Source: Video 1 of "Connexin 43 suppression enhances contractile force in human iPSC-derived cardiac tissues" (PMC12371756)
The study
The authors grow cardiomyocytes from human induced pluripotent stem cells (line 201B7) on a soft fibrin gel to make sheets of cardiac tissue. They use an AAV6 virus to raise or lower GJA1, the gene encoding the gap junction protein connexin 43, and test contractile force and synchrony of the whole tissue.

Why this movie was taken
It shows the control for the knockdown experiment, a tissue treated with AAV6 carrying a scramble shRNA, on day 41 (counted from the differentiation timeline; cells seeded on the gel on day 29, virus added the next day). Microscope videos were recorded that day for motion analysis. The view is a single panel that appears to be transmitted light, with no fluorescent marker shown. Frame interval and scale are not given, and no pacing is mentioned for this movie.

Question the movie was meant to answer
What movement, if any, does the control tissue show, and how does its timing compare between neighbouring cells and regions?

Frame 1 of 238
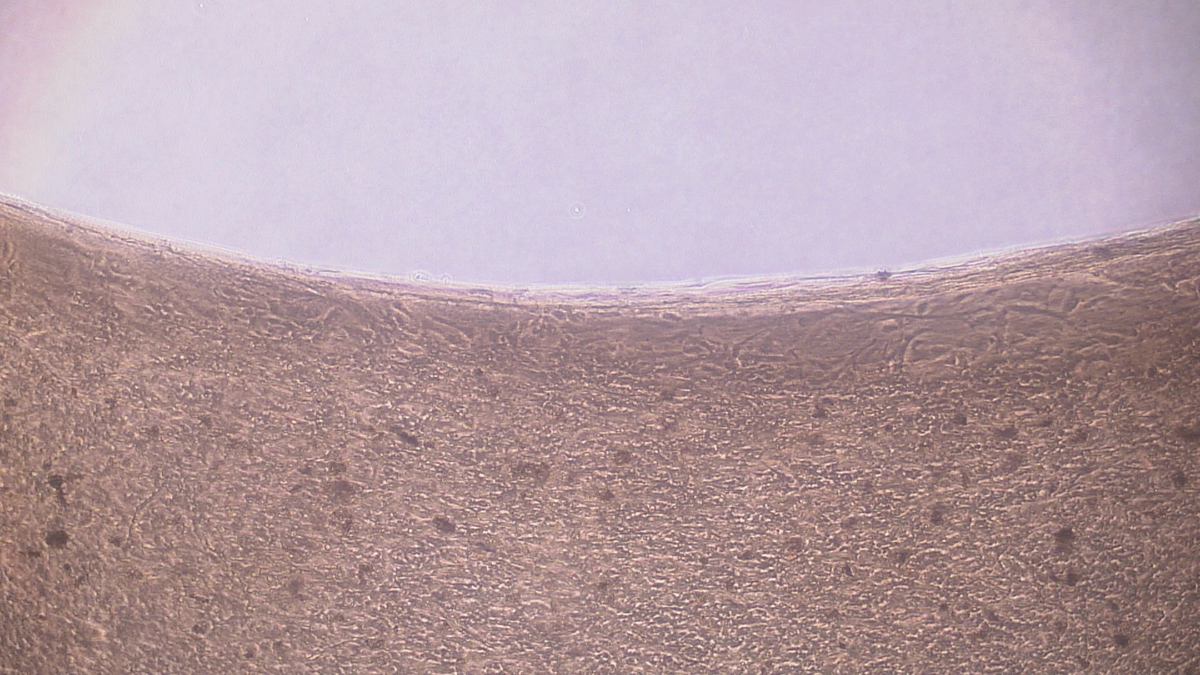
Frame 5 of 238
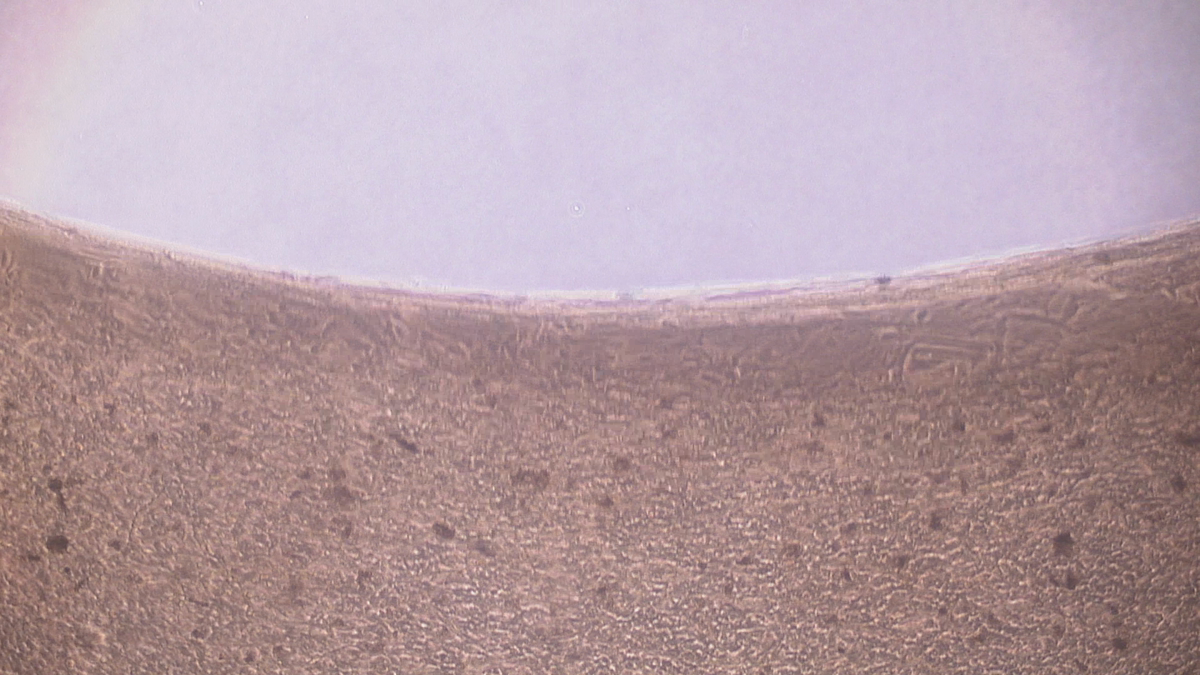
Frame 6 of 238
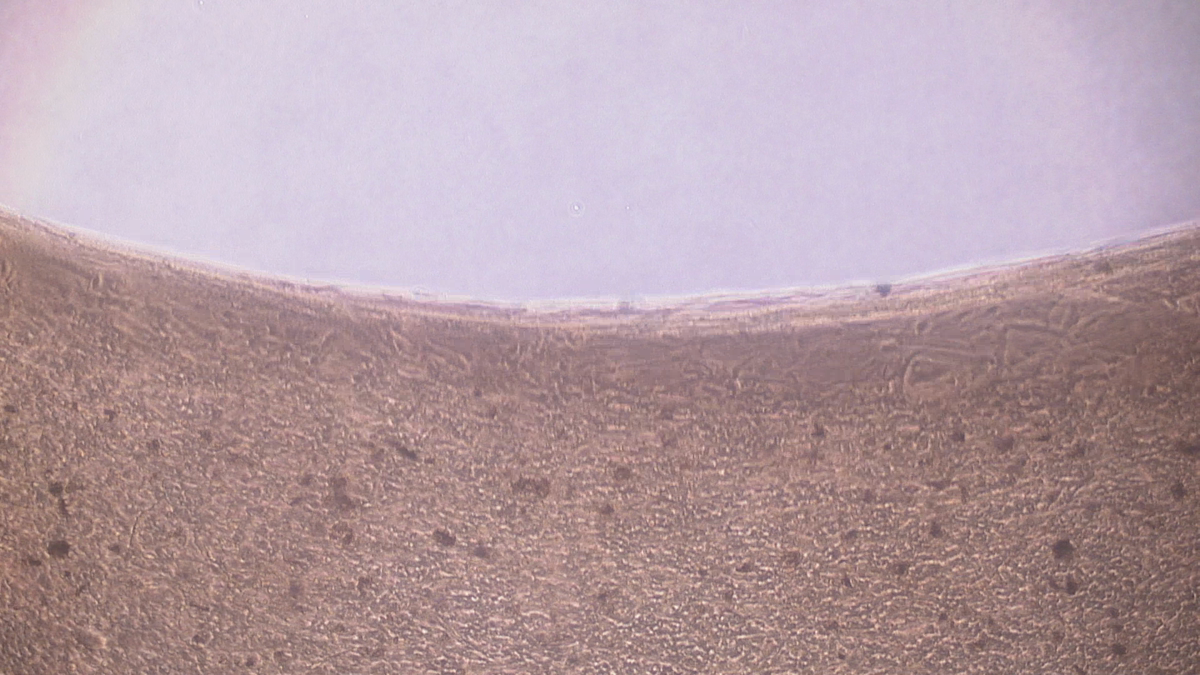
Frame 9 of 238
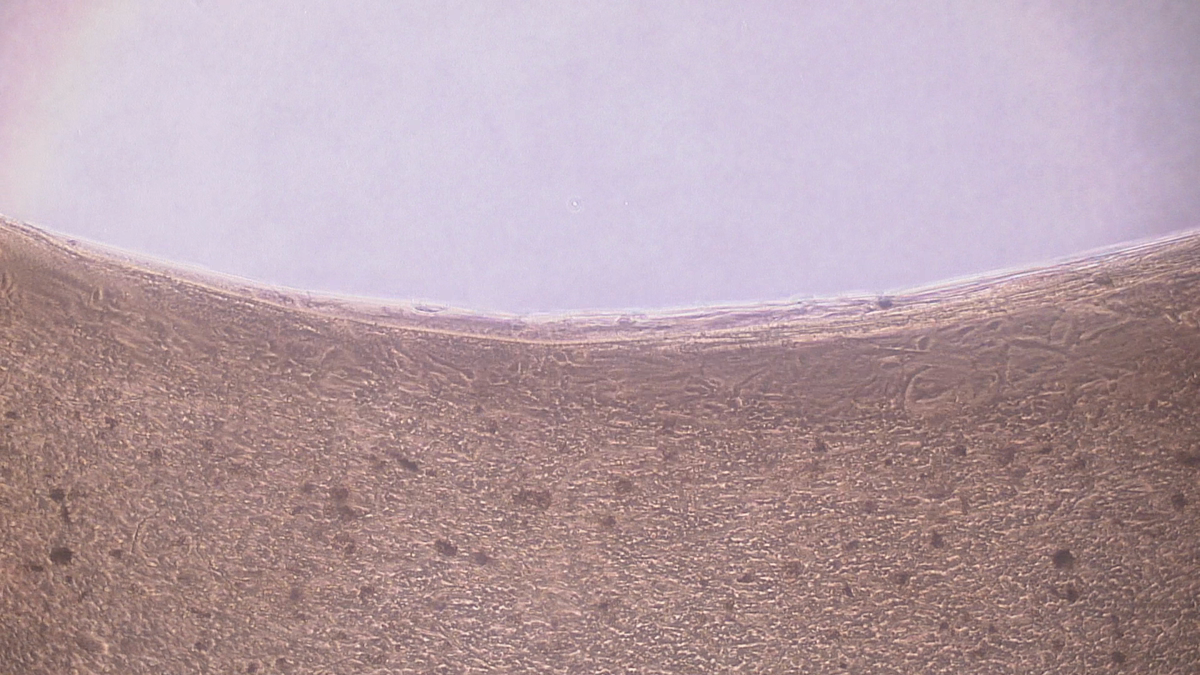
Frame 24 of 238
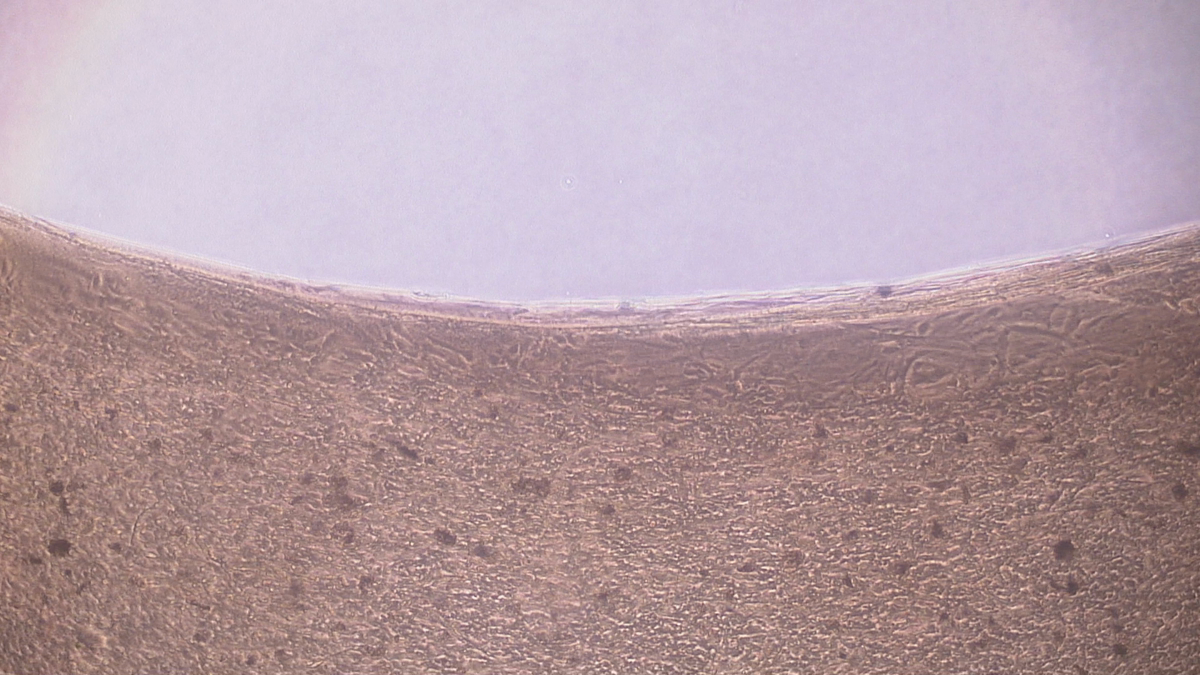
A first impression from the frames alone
Sheet shortens across the visible cell-outline direction and hardly along it. Seen: in all five beats the tissue behind the rim is compressed perpendicular to the border (about 6 to 7 percent at peak by the earlier measurement) and by less than 1 percent along it, although many outlines run parallel to the border. Established: aligned cardiomyocytes shorten mainly along their myofibrils. Inference: the visible outlines may belong to a surface layer that hides force-bearing cells in another orientation, or the ends may be held so that force along the outlines is nearly isometric and only the free edge can yield. In the second case, edge displacement would under-report or misreport the main contractile force, which matters if motion is used as a readout of GJA1 knockdown.

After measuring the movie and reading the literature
Held heart-tissue sheet narrows but barely shortens
With each beat, the part of a lab-grown human heart-tissue sheet seen near its free edge narrows by 4 to 11 percent across that edge but shortens by only about half a percent or less along it, probably because the sheet is held at both ends.

The cause of this pattern cannot be tested with these files: neither holder is in view, no end is released, and there is no sarcomere stain with a known axis. What can be tested is the movement, and there the first reader was right. In 5 of 5 beats of the control tissue, the field narrows across the border by 6.7 to 6.8 percent on average and shortens along it by 0.4 percent. In 3 of 3 beats of the knockdown tissue it narrows by 5.8 to 5.9 percent with almost no net change along. Artificial strains in either direction were recovered within 0.0002 in both movies, so lengthwise shortening was not missed. That is two tissues, one per treatment, and says nothing about an effect of the knockdown.

The average hides a steep gradient. Narrowing is 10 to 11 percent close behind the rim but only about 4 percent in the deepest rows, and 3 percent in the knockdown tissue. The rim also opens at several positions at peak, though not at all. Some of the near-rim value is therefore probably the margin tilting or curling. The deep narrowing is still about eight times the lengthwise strain in the control. Local lengthwise strain is not always negligible: the sides of the knockdown field shorten by about 1.5 percent while its middle lengthens by 0.7 percent.

The simplest cause is the mounting. Figure 1B shows a rectangular sheet between two plastic holders with free sides. If the concave edge in view is a free side, the tissue can pull on the holders without shortening and can only narrow. The cancelling strains in the knockdown tissue fit this; the control shows no such cancelling. I put it at 75 percent.

The outlines are not proof of myofibril direction. On the left, the direction of least strain falls between texture and border, somewhat nearer the border. This neither shows nor excludes force-bearing cells running across.

The concern about the knockdown readout is largely met: force came from a load cell, and motion gave only the time of first peak along X. Figures 2F and 3F show clear X movement in other fields, so this edge view should not be extended to them.

The nearest paper I opened, from the same laboratory, treats its set-up as isometric and found no alignment; directional strain and lateral deformation are already mapped in cardiac microbundles. A 2022 paper on aligned tissue by this group could not be read. The finding is real and mechanically ordinary; only the numbers are new.

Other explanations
1. Tilt or curl of the free margin (foreshortening). For: the pale rim opens at 3 of 6 positions in beat 4, from 12-21 to 24-27 px at the peak frame (a fourth, x 780, 31 to 41; x 480 and 880 little changed); strain is 2.6 times larger near the rim than deep; contrast drops. Against as whole cause: 4.0-4.2 % remains deep in 5 of 5 beats. About 55 % that it adds to the near-rim value, 12 % that it is the main cause; deep tilt cannot be excluded from one view, and darkening cannot separate it from thickening. 2. Hidden force-bearing cells running across. For: outlines are not sarcomeres. Against: not required. On the left, texture is at 34-35 degrees and weak, and the low-strain axis at 19 degrees lies between it and the border (9 degrees), somewhat nearer the border; elsewhere texture, border and strain coincide, so the test is weak. About 10 %. 3. Tracking failure along the outlines: excluded by synthetic controls in both movies. 4. Drift: gives no strain, and the tissue returns to rest.

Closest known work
PMC5965888 (opened), nearest: same laboratory, cardiac cell sheet on fibrin gel; calls the force set-up isometric, found no cell alignment and random beating directions. Differs: no strain map. PMC8079399 (opened): gel fixed on two sides, free on two; osteoblast-like cells align along the fixed axis. Same boundary; no beating. PMC10965069 (opened): directional strain maps of beating cardiac microbundles. PMC13492994 (opened): displacement PCA of microbundles; PC1 contraction aligned with the main axis, PC2 lateral deformation. Same kind of measure; pillars differ from fixed holders. Takada 2022 (Biomaterials 281, 121351), cited in the supplement, is on aligned tissue of this laboratory with unidirectional contraction and may be closer; my search did not return it and I have not read it. What is left as new: the numbers for two fibrin-gel sheets, one per treatment.

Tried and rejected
Template matching without pre-warping kept only 17-23 % of points; replaced by iterative registration. Texture versus border as the guide of the strain axis: undecided over most of the field because they coincide. Automatic rim width: noisy. Darkening: cannot separate thickening from tilt. Edge arc length: not a material strain, withdrawn as evidence. Early transient shortening along the border: looked for in one beat, not found. My first statement that 6-7 % describes the deeper sheet was too strong and is narrowed to a field average.

